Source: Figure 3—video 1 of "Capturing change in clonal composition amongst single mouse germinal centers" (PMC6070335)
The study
The authors implant a window over the inguinal lymph node of living mice and image the same node repeatedly by multiphoton microscopy, to follow B cells and germinal centres (GCs) over days to weeks.

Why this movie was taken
It belongs to the part on how GCs start after immunisation. B1-8hi B cells expressing CFP were transferred into CCL19-Cre EYFP mice (YFP marks fibroblastic reticular cells), which were immunised with NP-CGG two days later. The text cites the movie for 72–120 h after immunisation; the exact time is not given. Single tilted 3D view with axes; the caption places a high-density GC at right and a low-density primary focus at left. The caption gives YFP as green and both CFP and collagen (second harmonic) as blue, so which cells are which is uncertain. The printed clock runs 0 to about 2 h 24 min; the caption says about 2 h at 15 s per frame, which does not match exactly. No scale bar.

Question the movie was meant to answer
Do cells move within or between the two regions over about two hours, and if so, where?

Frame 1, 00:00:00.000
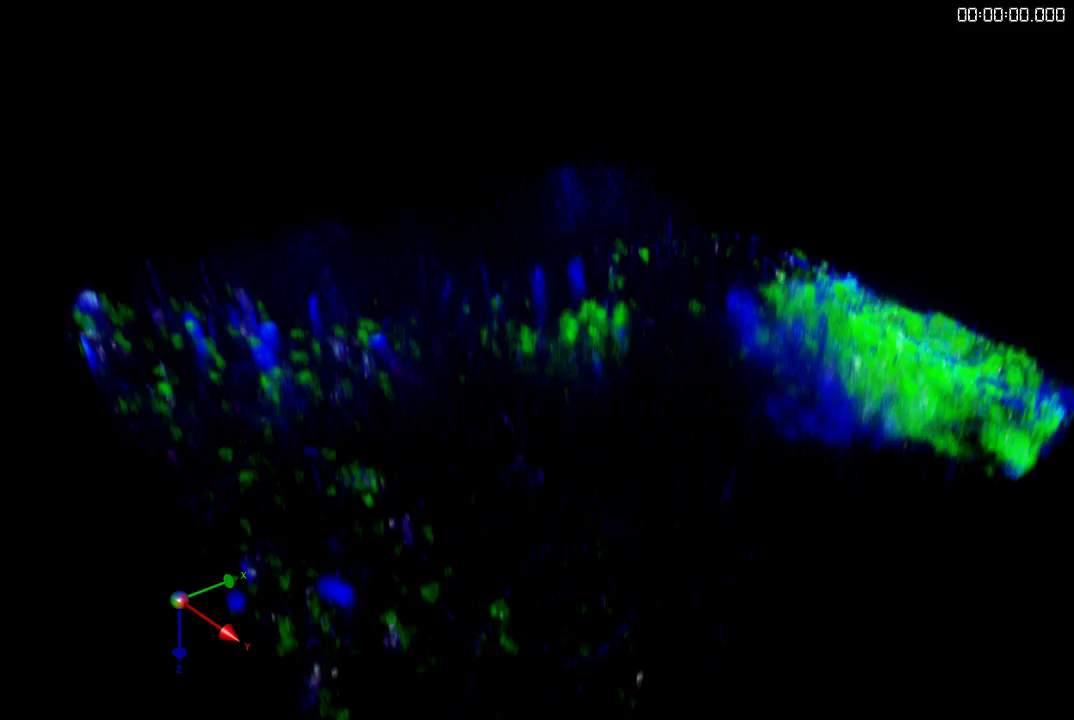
This is an immune response taking shape inside a living lymph node. The transferred B1-8hi B cells carry receptors that bind NP strongly. In work on other responses, such cells take up antigen, meet helper T cells at the edge of the follicle and divide. Some become plasmablasts, while others switch on Bcl6 and gather among follicular dendritic cells as a germinal centre (GC). Fibroblastic reticular cells supply scaffold and chemokines, and collagen forms the capsule and fibres.

Two states of organisation sit side by side. The GC is a tightly packed mass, whereas the primary focus holds separate compact bodies, singly or in small clusters, spread through a large volume. Few bodies occupy the tissue between, apart from one cluster nearer the focus.

The caption assigns the signal filling the GC to stromal YFP. The scattered YFP-channel bodies are compact rather than branched, but YFP-marked cells in the study's companion movie look the same, so these are probably stromal cell bodies whose thin processes are too dim to see. Ccl19-lineage reticular cells occur in every lymph-node compartment (PMC12651234). The larger bodies in the shared CFP/collagen channel, and the diffuse patch flanking the GC, could be B cells or matrix; their upright stretching is probably partly optical blur along depth. In this tilted view, "deep" can also mean nearer the viewer.

The movie asks whether cells wander locally, join the GC, or cross between the sites. One frame shows arrangement, not movement.

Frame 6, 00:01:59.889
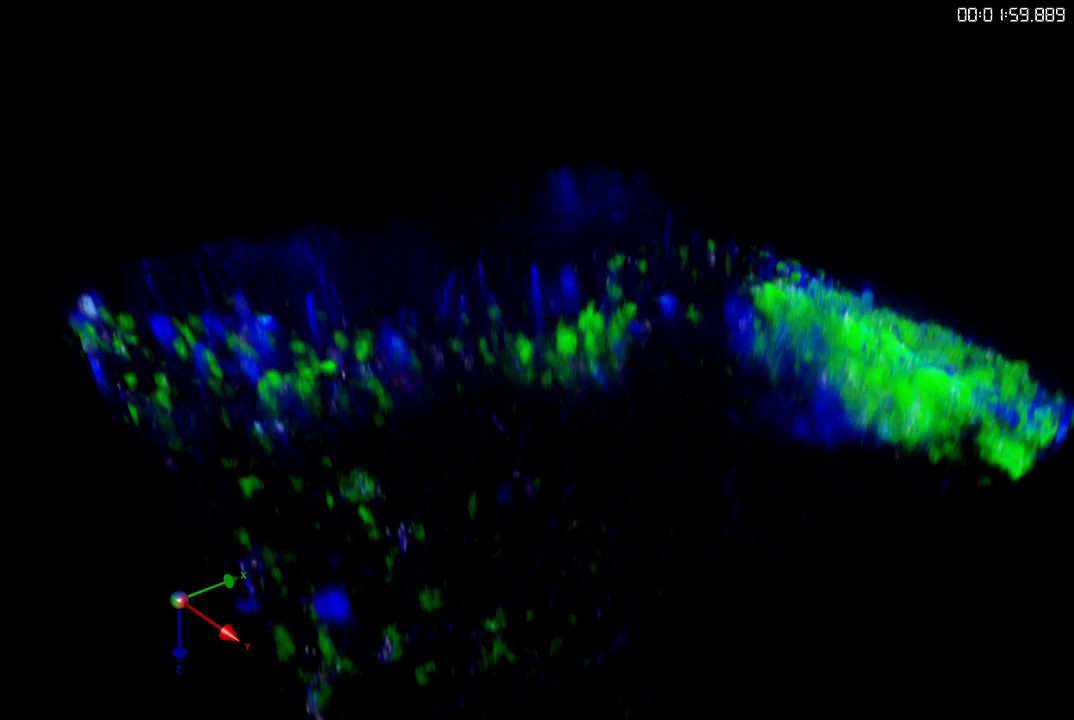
The tissue is still settling, so little of the change in this interval can be read as cell migration. The GC, middle cluster and upper focus slide together by roughly half the width of a large body. Once that slide is allowed for, the YFP-channel bodies in the GC and middle cluster keep much the same arrangement.

The large body deep in the focus goes from elongated to rounder, and a compact body becomes distinct between the middle cluster and the GC. Both lie in the shared CFP/collagen channel, and fixed collagen should not reshape or appear this fast, so they are more likely CFP-bearing cells. In models built on imaging of GCs, B cells average about 7.5 µm per minute (PMC5165234), so two minutes is enough for such small changes. The second body's origin is not visible, so it is not evidence of traffic between sites.

The GC keeps its outline and most of its YFP-channel pattern, with no cell yet seen moving inside it. YFP-channel signal in the upper focus and middle cluster about doubles while that of the GC does not, and the overlying haze brightens too, so a shift in the sampled tissue is likelier than recruitment or division.

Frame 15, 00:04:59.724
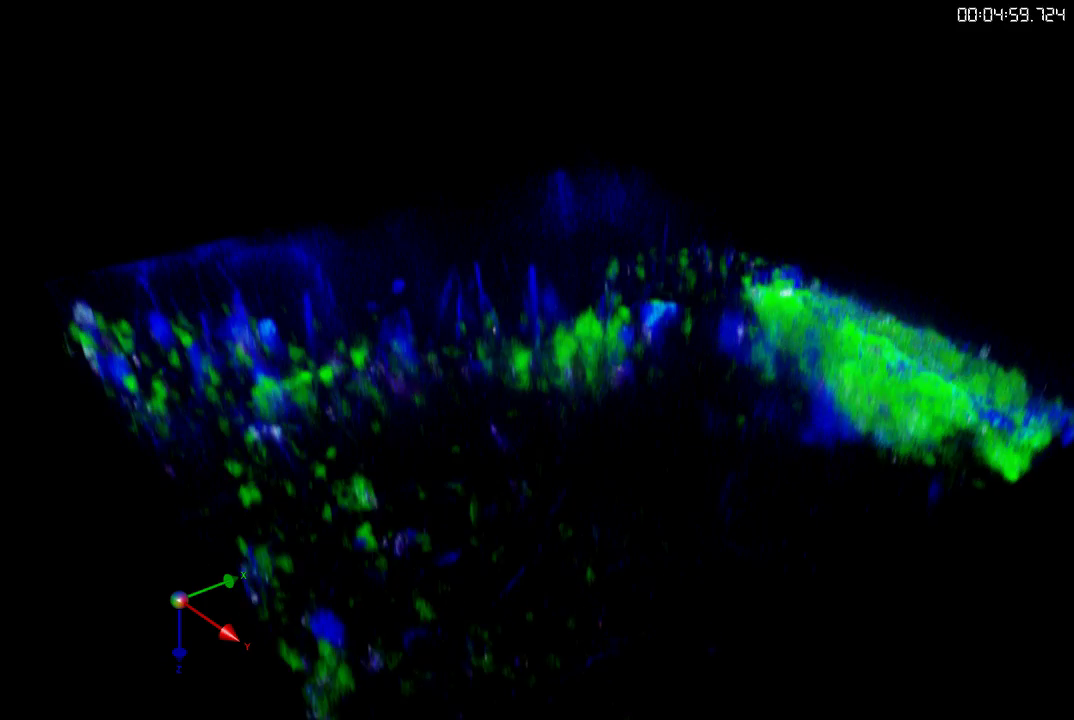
Individual cells are migrating while both response sites hold their positions. The clearest is a small round body above the focus, on the side of the superficial collagen haze. It takes successive steps in one direction, away from the GC, while the thin upright strands beside it stay put. The shared CFP/collagen channel therefore probably contains both crawling, CFP-bearing B cells and fixed collagen fibres. This cell's persistent path suggests migration rather than drift, but one track cannot show guidance by chemokines.

The large deep body in the focus becomes two-lobed, then compact again. Two touching cells sliding past each other, or one cell changing shape, explain this better than division.

Beside the middle cluster, the body noted earlier enlarges, turns angular and gains signal in both channels at about 3 minutes, when no YFP-channel body lies against it. One cell can therefore show both signals, perhaps because bright CFP spills into the YFP channel, so mixed signal alone does not prove contact. The body edges toward the cluster but stays in the gap. Another faint body appears just deep to the GC, but its origin is unseen, so exit is unproven. No cell visibly crosses between the sites.

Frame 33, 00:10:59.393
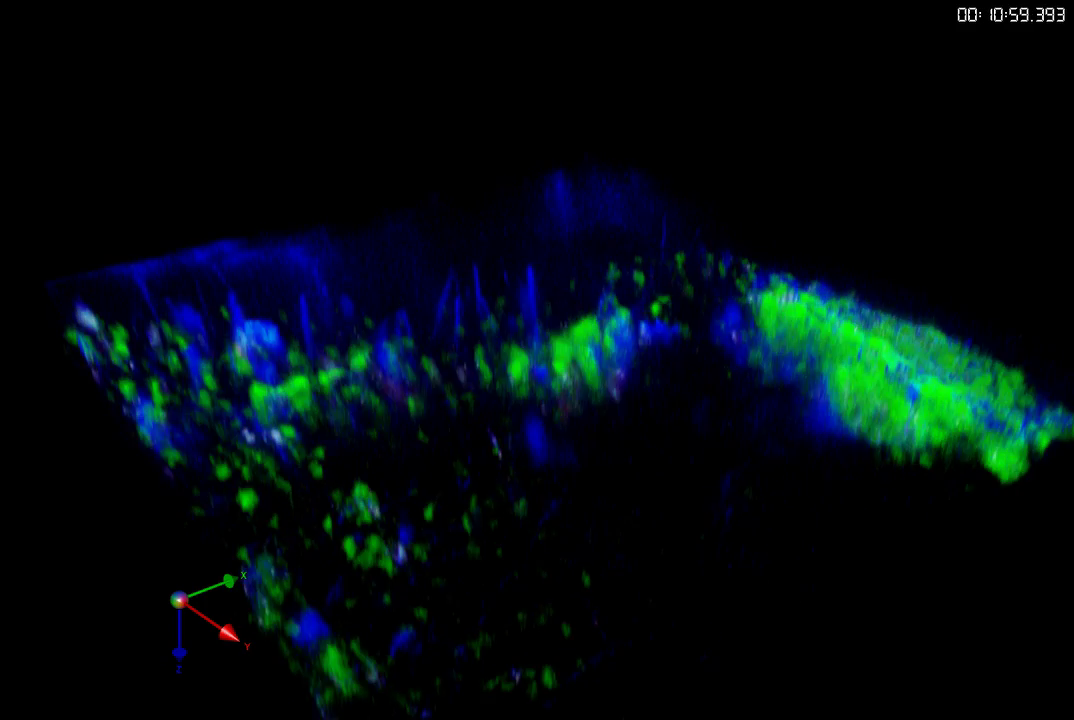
Cells keep crawling in several directions, and some meet, without any net flow between the two sites. In the upper focus, two large bodies with signal in both channels draw together and become one broad mass. This is probably contact or overlap in the projection; fusion is unlikely, and whether they exchange signals cannot be seen.

The small round body above the focus keeps moving away from the GC, now sinking toward the focus layer. Deep to the middle cluster, a faint body takes small successive steps the opposite way, toward the GC, and brightens, but stays well short of it. Opposed headings argue against tissue drift and fit individual migration.

In the gap, the angular body narrows against the cluster, leaving a flatter body beside it, as a motile cell or separating pair might. The faint body deep to the GC is gone, so it still offers no evidence of exit. The GC margin and its YFP-channel pattern hold in place. The bodies that clearly travel are all in the CFP/collagen channel, which fits fixed YFP-bearing stroma with B cells crawling through it.

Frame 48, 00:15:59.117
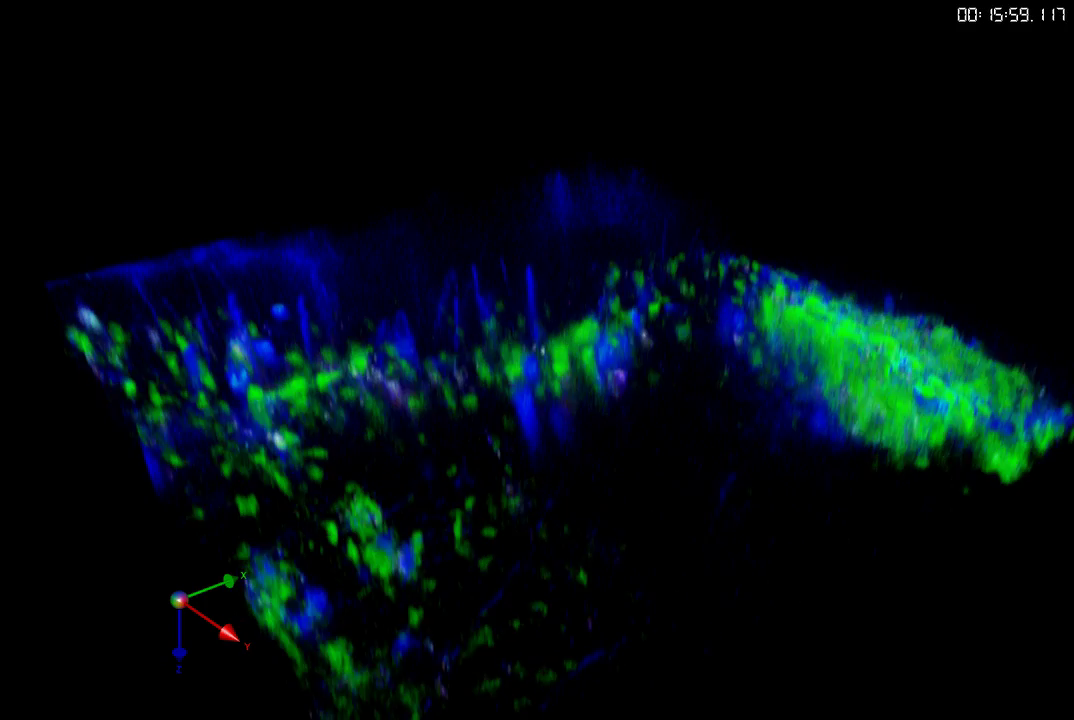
Cell contacts in the focus are proving brief, so encounters here look like transient touches between motile cells. The broad mass in the upper focus comes apart over about two minutes. A small round body emerges from its superficial side and steps toward the capsule, while the rest stays behind as elongated bodies. This argues against fusion and fits cells that had touched or overlapped. The tilted view leaves open how much of that step is along depth.

The body deep to the middle cluster lengthens and brightens toward that cluster instead of continuing to the GC. Its earlier heading was therefore not sustained, which is more like wandering than homing. In the gap, the flat body shrinks and is lost without a visible path into the GC.

Deeper in the focus, bodies in the two channels pack more closely, perhaps through local contacts, though brightening there could partly reflect a depth shift. The GC margin and its YFP-channel pattern stay put. Near the GC's middle, a CFP/collagen-channel body that had held still begins to stretch toward the far end at about 15–16 minutes, as a crawling cell does when it sets off. No cell visibly crosses between sites.

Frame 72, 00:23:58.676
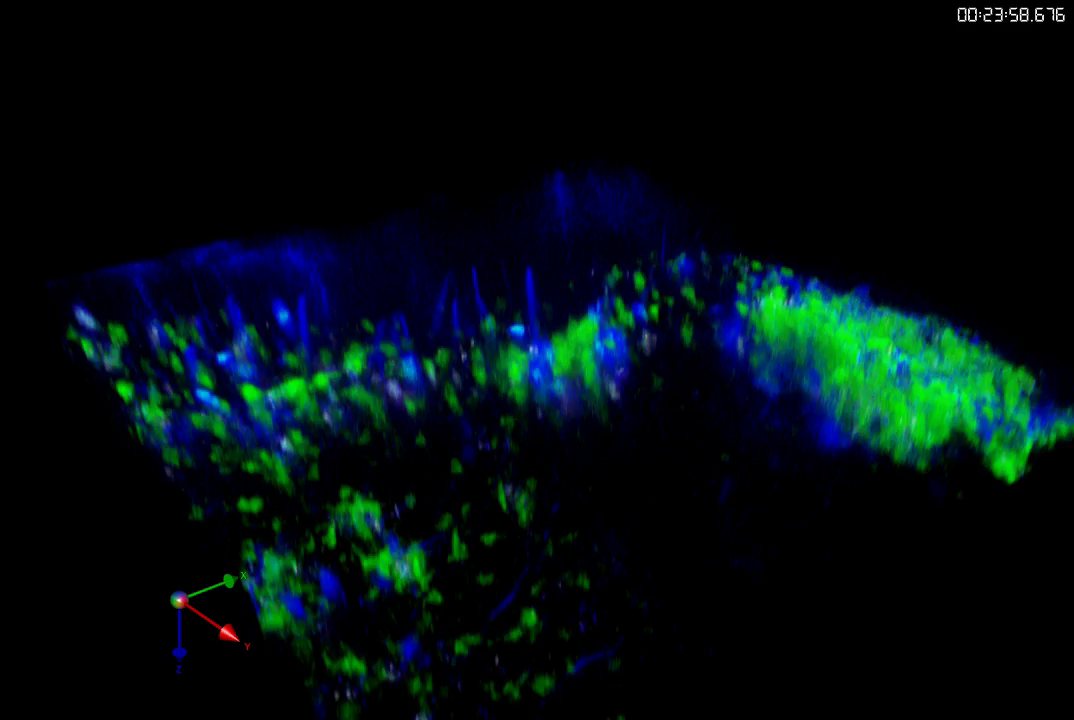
A probable CFP-bearing B cell now travels along the GC. Between about 15 and 21 minutes it moves about three body widths toward the far end, through the mass or just over its surface, and settles beside the notch there. The surrounding YFP-channel pattern does not move with it, so this is crawling past fixed, probably stromal, cells.

Outside the GC, cells from the two channels keep coming together. The elongated body deep to the middle cluster shortens from its deep end within about two minutes, then becomes a compact bright body within the cluster, like a crawling cell drawing in its rear. It probably joined the cluster, though overlap along depth could look similar.

In a small group deep in the focus, a body moves from the edge to among its YFP-channel neighbours, perhaps a B cell wedging in among stroma. The round body near the capsule has stopped its advance; a second body lies against it briefly, then fades from view, another short encounter.

The notch in the GC's deep margin was present from the start, so it is not a sign of cells leaving. The capsular haze dims as a deep fibre sharpens, so a small depth shift may contribute to bright bodies newly visible in the focus.

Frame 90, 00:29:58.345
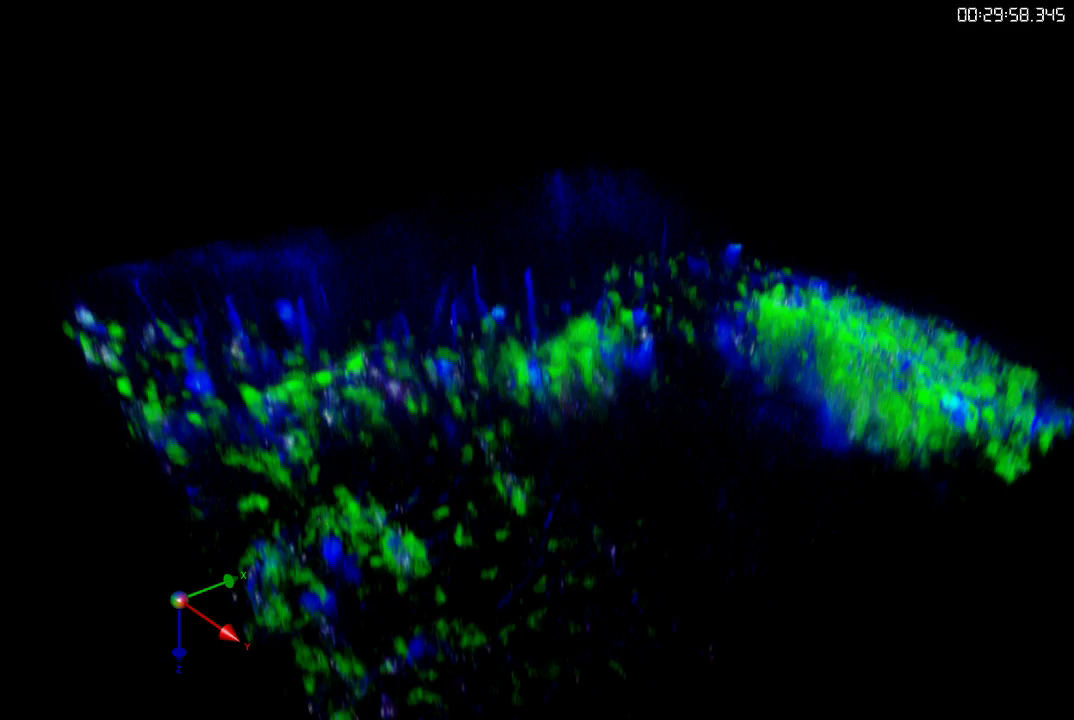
Motile cells keep reshuffling inside both sites, and one cell in the GC reverses. The CFP/collagen-channel body that settled beside the notch at the GC's far end stays there until about 27 minutes. It then takes successive steps back toward the GC's middle, showing mixed signal on the way. Fixed collagen would not travel like this and the YFP-channel pattern around it holds still, so it is probably a CFP-bearing B cell crawling through the GC or just over its surface. Its out-and-back path looks like wandering rather than travel to a fixed destination.

Deep in the focus, two large bodies approach each other: one leaves the edge of its small group while its neighbour edges toward the capsule. A body in the upper focus heads away from the GC, so directions remain mixed.

The bright body in the middle cluster fades, leaving its joining unconfirmed. At about 30 minutes another appears at the GC's near, superficial edge, its origin unseen. Crossing between sites remains undetected.

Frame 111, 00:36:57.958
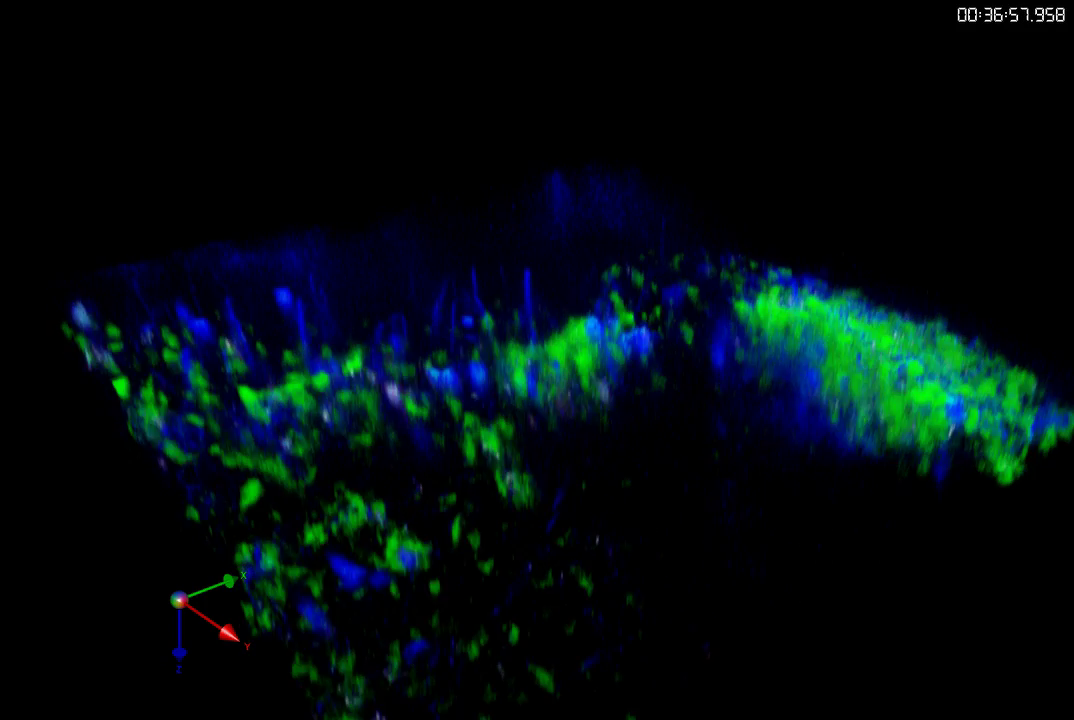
Probable CFP-bearing B cells continue to crawl locally, while YFP-channel bodies mostly keep their places. In the upper focus, one large CFP/collagen-channel body climbs steadily toward the capsule while the upright strands beside it stay put. Its earlier course away from the GC has therefore turned, which fits a motile B cell wandering without a sustained heading.

The two large bodies deep in the focus come closest at about 32 minutes, then draw apart. One slips deeper; the other stretches toward the GC side and touches a smaller neighbour. Their approach was another brief encounter, with no sign of lasting pairing.

Two bodies become brighter and more distinct between the focus and the middle cluster, and others show mixed signal at the cluster's gap-facing edge; recruitment is unproven.

The body that had crossed the GC now stays almost in place and dims. Another appears just deep to the GC margin at about 33 minutes and lingers there, possibly leaving the GC or passing beneath it. The body at the near superficial edge steps away from the GC into the gap between about 30 and 33 minutes, then is lost beside another gap body, which itself drifts slowly toward the middle cluster. A cell has thus moved off the GC's border, but whether it had been inside is unseen. No crossing from one site to the other is visible.

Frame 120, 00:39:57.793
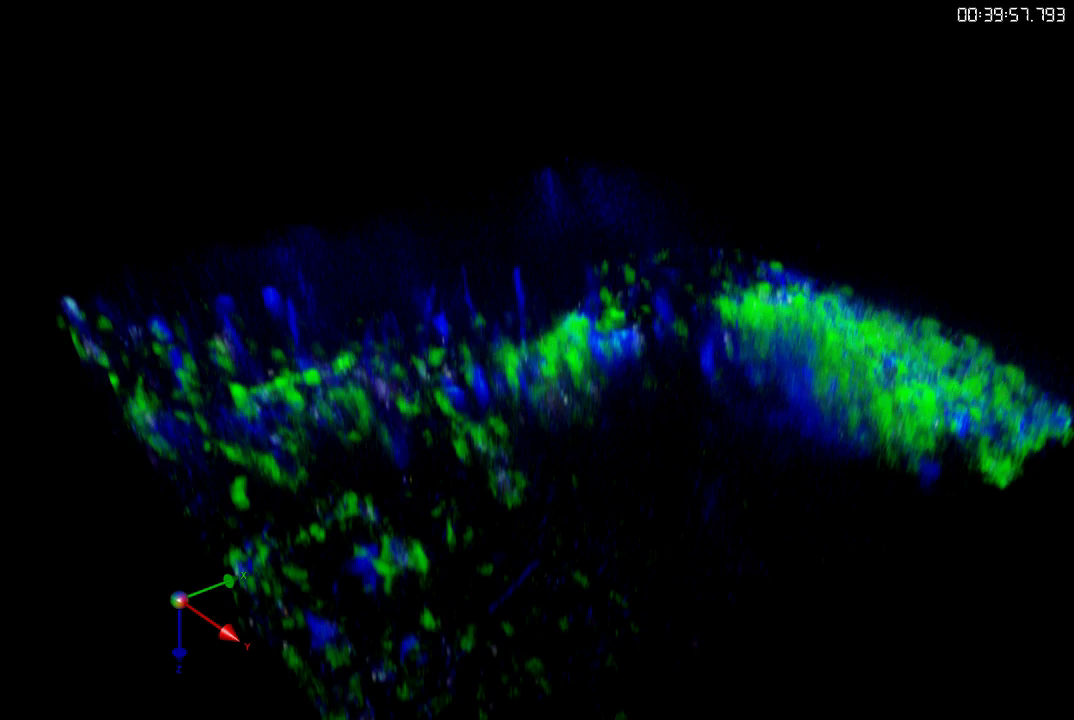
Individual cells keep making short, differently directed moves within the focus, with still no visible traffic between it and the GC. Late in the interval the GC, focus and fibres all slide together, so only movement relative to neighbours counts as migration.

Deep in the focus, the small body slips into the neighbouring group first. The large body then rounds up and reaches the group's edge, while the ring of YFP-channel cells opens. YFP-channel bodies move much less than the travelling ones, so this fits B cells wedging in among stromal cells, but contact along depth is unproven. The two bright bodies beside the middle cluster draw closer together and sink slightly, losing their mixed signal.

The body that had been climbing toward the capsule now stalls, whereas a neighbour in the upper focus rises and steps toward the GC, reaching an upright strand. Such stop-and-go movement suggests local wandering. Just deep to the GC, the lingering body becomes compact but does not depart, so exit remains unconfirmed.

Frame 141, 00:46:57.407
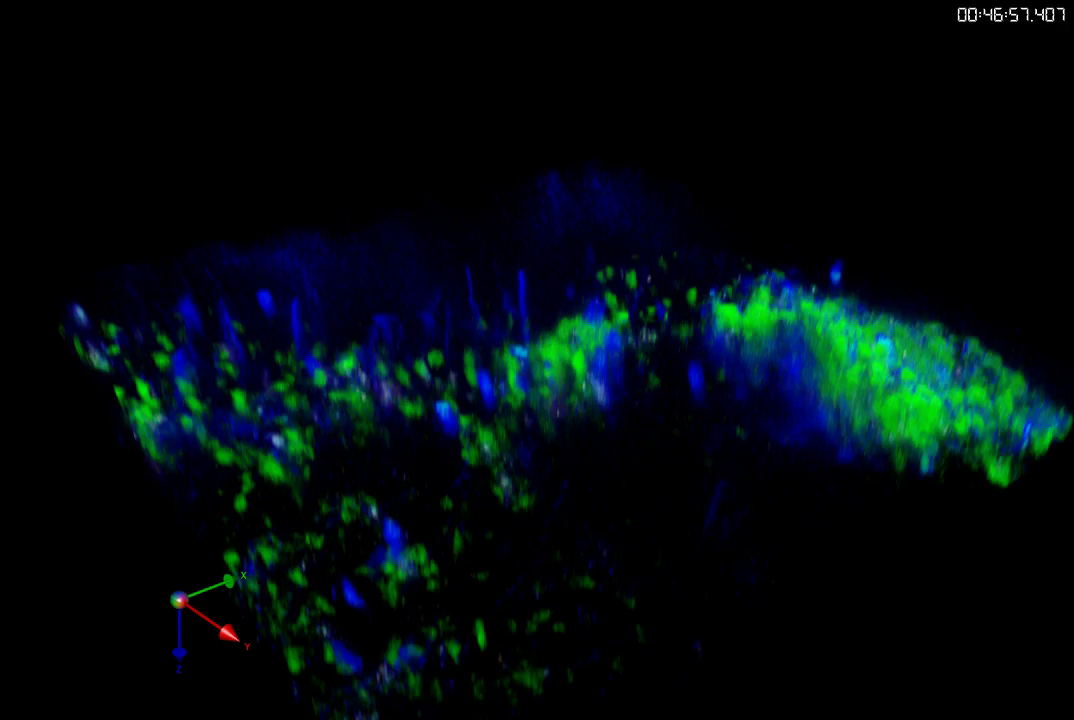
Probable CFP-bearing B cells keep crawling past a nearly fixed YFP-channel network, and one makes a sustained journey inside the GC. This body moves stepwise through the GC, or just over its surface, toward the far end, nearly three body widths in about seven minutes. It brightens with mixed signal at about 42–44 minutes, then narrows as it nears that end. This directed stretch fits a motile B cell, but does not reveal a guiding cue.

In the superficial gap, another body moves steadily toward the middle cluster from about 41 minutes and reaches its superficial edge by about 45. A gap cell can therefore join the cluster's border, though its own origin is unclear.

Deep in the focus, the large body moves in among its neighbours and rounds up there for several minutes. By 47 minutes an elongated body protrudes from the group toward the capsule, probably the same cell leaving. Another elongated body appears nearby, its origin unseen, so division is not established.

Beside the middle cluster, the two bodies touch, then separate as one slips deeper: another temporary contact. Around 44 minutes a body appears just outside the GC's superficial edge and stays there. It could have left the GC or arrived from elsewhere, and no cell crosses between sites.

